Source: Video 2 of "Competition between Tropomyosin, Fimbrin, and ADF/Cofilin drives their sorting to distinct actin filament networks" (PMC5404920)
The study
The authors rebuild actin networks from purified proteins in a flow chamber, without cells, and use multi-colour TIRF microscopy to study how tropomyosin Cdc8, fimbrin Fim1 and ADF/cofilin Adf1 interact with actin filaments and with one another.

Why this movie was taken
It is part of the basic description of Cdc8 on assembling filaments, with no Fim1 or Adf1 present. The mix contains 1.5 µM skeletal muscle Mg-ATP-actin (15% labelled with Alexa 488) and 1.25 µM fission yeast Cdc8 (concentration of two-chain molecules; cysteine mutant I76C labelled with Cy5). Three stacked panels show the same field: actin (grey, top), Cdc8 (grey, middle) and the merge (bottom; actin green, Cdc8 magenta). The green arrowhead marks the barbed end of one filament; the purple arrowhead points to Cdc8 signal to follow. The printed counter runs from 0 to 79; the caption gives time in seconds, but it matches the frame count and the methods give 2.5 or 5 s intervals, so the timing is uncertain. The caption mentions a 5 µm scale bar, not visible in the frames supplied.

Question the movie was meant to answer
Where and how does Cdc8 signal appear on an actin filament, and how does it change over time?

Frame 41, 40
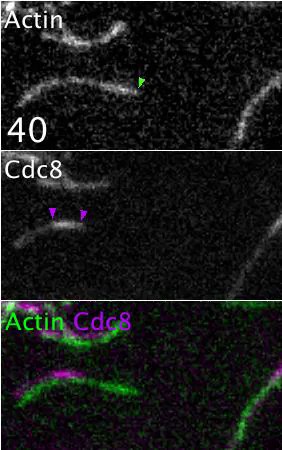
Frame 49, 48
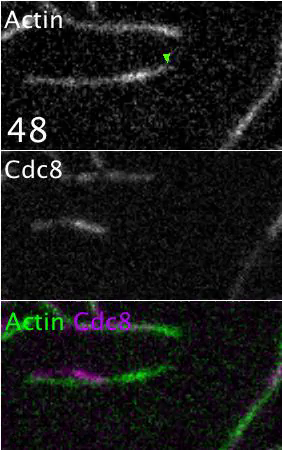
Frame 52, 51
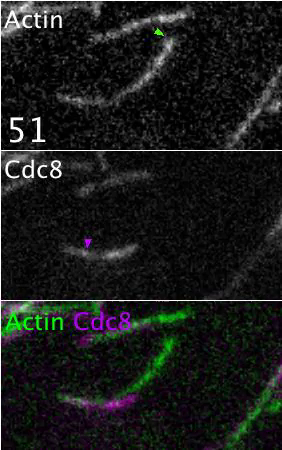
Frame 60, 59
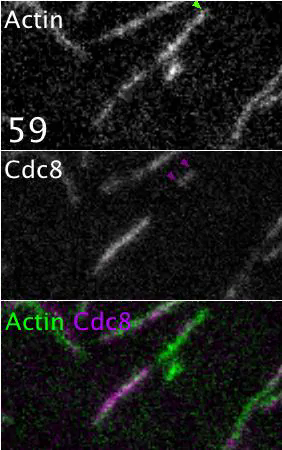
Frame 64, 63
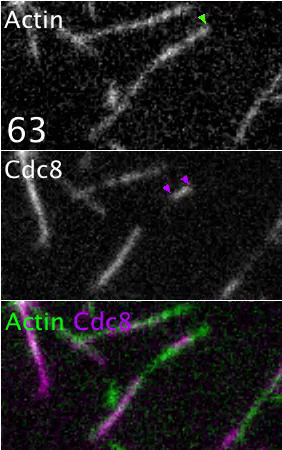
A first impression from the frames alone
One filament site seems to stop Cdc8 cables: both cable fronts end there and the gap never closes. Seen: the main coat's front barely moves after about clock 40. Its second, brighter level ends at the same place as the first. When a new segment appears just ahead (clock 66), a Cdc8 gap remains between them through clock 79. Actin at or near this place is continuous but dims in some frames (clocks 59, 73). Established: the two strands should load independently, and a mismatch gap of a few subunits would be too small to see. Inference: two independent cables stopping together, plus a second segment that does not cross from the other side, suggests a local barrier such as a lattice defect, an annealing junction, a surface contact or a hinge. Judged roughly from filament length, the site lies where the barbed end was early in the movie. The repeated actin dimming could instead be simple loss of TIRF depth.

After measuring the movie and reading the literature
Tropomyosin coat stalls at one filament position
On one actin filament both tropomyosin strands stop growing at about the same place for some 100 seconds and a half-micrometre bare gap stays beyond it; the paper's own kymograph already plots this, and whether a special blocking site causes it cannot be told from one filament.

First, what could not be tested: one filament, one site. No survey of shared stop sites, annealed two-colour actin or contact map is available, so the cause of the stall is untested.

Cdc8 tropomyosin grows along actin as two strands, one per face, seen as two brightness levels. The first reader saw both stop at one place, with a bare gap beyond, and proposed a local barrier.

The observation holds for this filament. Aligned on the pointed end, the first front moves from about 68 to 78 px by frame 40 and then stays (77.6, 77.9, 77.9 px in successive blocks). Edge fits over frames 45-65 give no detectable slope, though very slow creep is not excluded, while the barbed end advances about 1.6 px per frame. The second front catches up by about frame 41 and stops within about 0.3 um of the first, the limit set by blur. When a segment appears ahead, a gap of 0.55-0.75 um remains in 14 of 14 frames, perhaps narrowing. Actin there is variable but present, so depth alone does not explain it.

The paper's Fig 2B appears to show this filament and plots the stall, both levels and the dark line; the text calls such behaviour frequent stops and starts. Against a unique site: the second cable's other end stalls near px 39-46 over the same period, another filament in Fig 4A stalls for over 100 s, and a point barrier does not explain half a micrometre of bare actin beyond it. In a barrier-free re-run of the paper's model (parameters), strands that start level stay together in 120 of 120 runs, and a similar gap survives in 41 of 120. Stopping together and a lingering gap therefore do not need a barrier.

Against my ordinary reading: at the paper's concentration ratio so steady a stall never occurred (0 of 120), and only 15 of 120 at a lower ratio of 0.8. A generally lower Cdc8 level fits poorly, since a newer segment nearer the barbed end kept extending meanwhile. The simulation started from level strands and did not include a barrier model. Either the model understates pausing or something local pins the fronts.

Age of actin is unlikely to set the boundary: first binding fits random binding and pointed-end dimming is photobleaching. Muscle tropomyosin work opened here predicts only unresolvable gaps. Videos 1 and 3 showed no matching case by eye.

Verdict: a real stall and gap, already plotted in the source paper; ordinary pausing is somewhat more likely than a barrier, and one filament cannot decide.

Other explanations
1. Local barrier (lattice defect, annealing junction, contact, hinge). FOR: fixed position for about 40 frames, both levels within about 0.3 um, gap outlasting a segment from the other side, a stall steadier than the model at its stated ratio, and growth continuing elsewhere on the same filament. AGAINST: no annealing event seen; a point defect does not explain 0.5-0.75 um left empty beyond it; another edge stalls elsewhere on the same filament; co-termination is expected without it. About 0.3. Needed tests that cannot be run here: many filaments, two-colour annealed actin, a map of contacts.
2. Actin age or nucleotide state sets the boundary. FOR: the actin brightness step lies near the front. AGAINST: Methods attribute pointed-end dimming to photobleaching, the step drifts, new seeds form on younger actin, and first binding fits random binding with site age. About 0.08.
3. Out-of-register meeting of cables. AGAINST: such gaps are a few actin subunits, below resolution; this one is over 20 times larger. About 0.03.
4. Artefact (depth, bleaching, channel shift, tracing). AGAINST: front and gap are measured within the Cdc8 channel and repeat in the authors' own kymograph. About 0.04.
Remainder: unknown.

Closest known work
PMC5404920 (opened; source): nearest. Same filament and stall plotted and explained as stops and starts; shared barrier not proposed.
PMC6287813 (opened, passages): Tpm1.1 on preassembled actin, one- and two-strand levels, variable rates, meeting points, predicted unresolvable gaps of 1-6 actins. Differs: growth stops where strands meet, not at bare actin.
PMC4714992 (opened, passages): out-of-register gaps and their removal by diffusion; theory, tiny gaps.
PMC11506546 (opened; search terms gave no match): isoform clusters.
PMC7327902 (listing only): troponin-tropomyosin domains.
One search for lattice or annealing sites blocking tropomyosin found nothing on point.
Left as new: only the measured co-termination (within 0.3 um) and gap width, on one filament; and the note that the stall is steadier than the published parameters give.

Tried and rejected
- Actin brightness step as a lattice junction: it drifts, and the Methods attribute pointed-end dimming to photobleaching.
- Actin dimming specific to the gap: inconsistent between frames; a crossing fragment contaminates several (about 60-63, 72, 73, 76).
- A check front-drift figures were wrong when the front left the lattice (-18.4 values); replaced by checks.
- Two-step fit with free amplitudes was degenerate; replaced by fixed-separation residuals.
- Model limits: runs start with two level, filled strands on a fixed lattice; catching up from behind, and a model with a barrier, were not simulated. Strand separation was not tested for the end-to-end-only model.
- Other filaments in this field were not measured: their pointed ends leave the field or lie under the label.

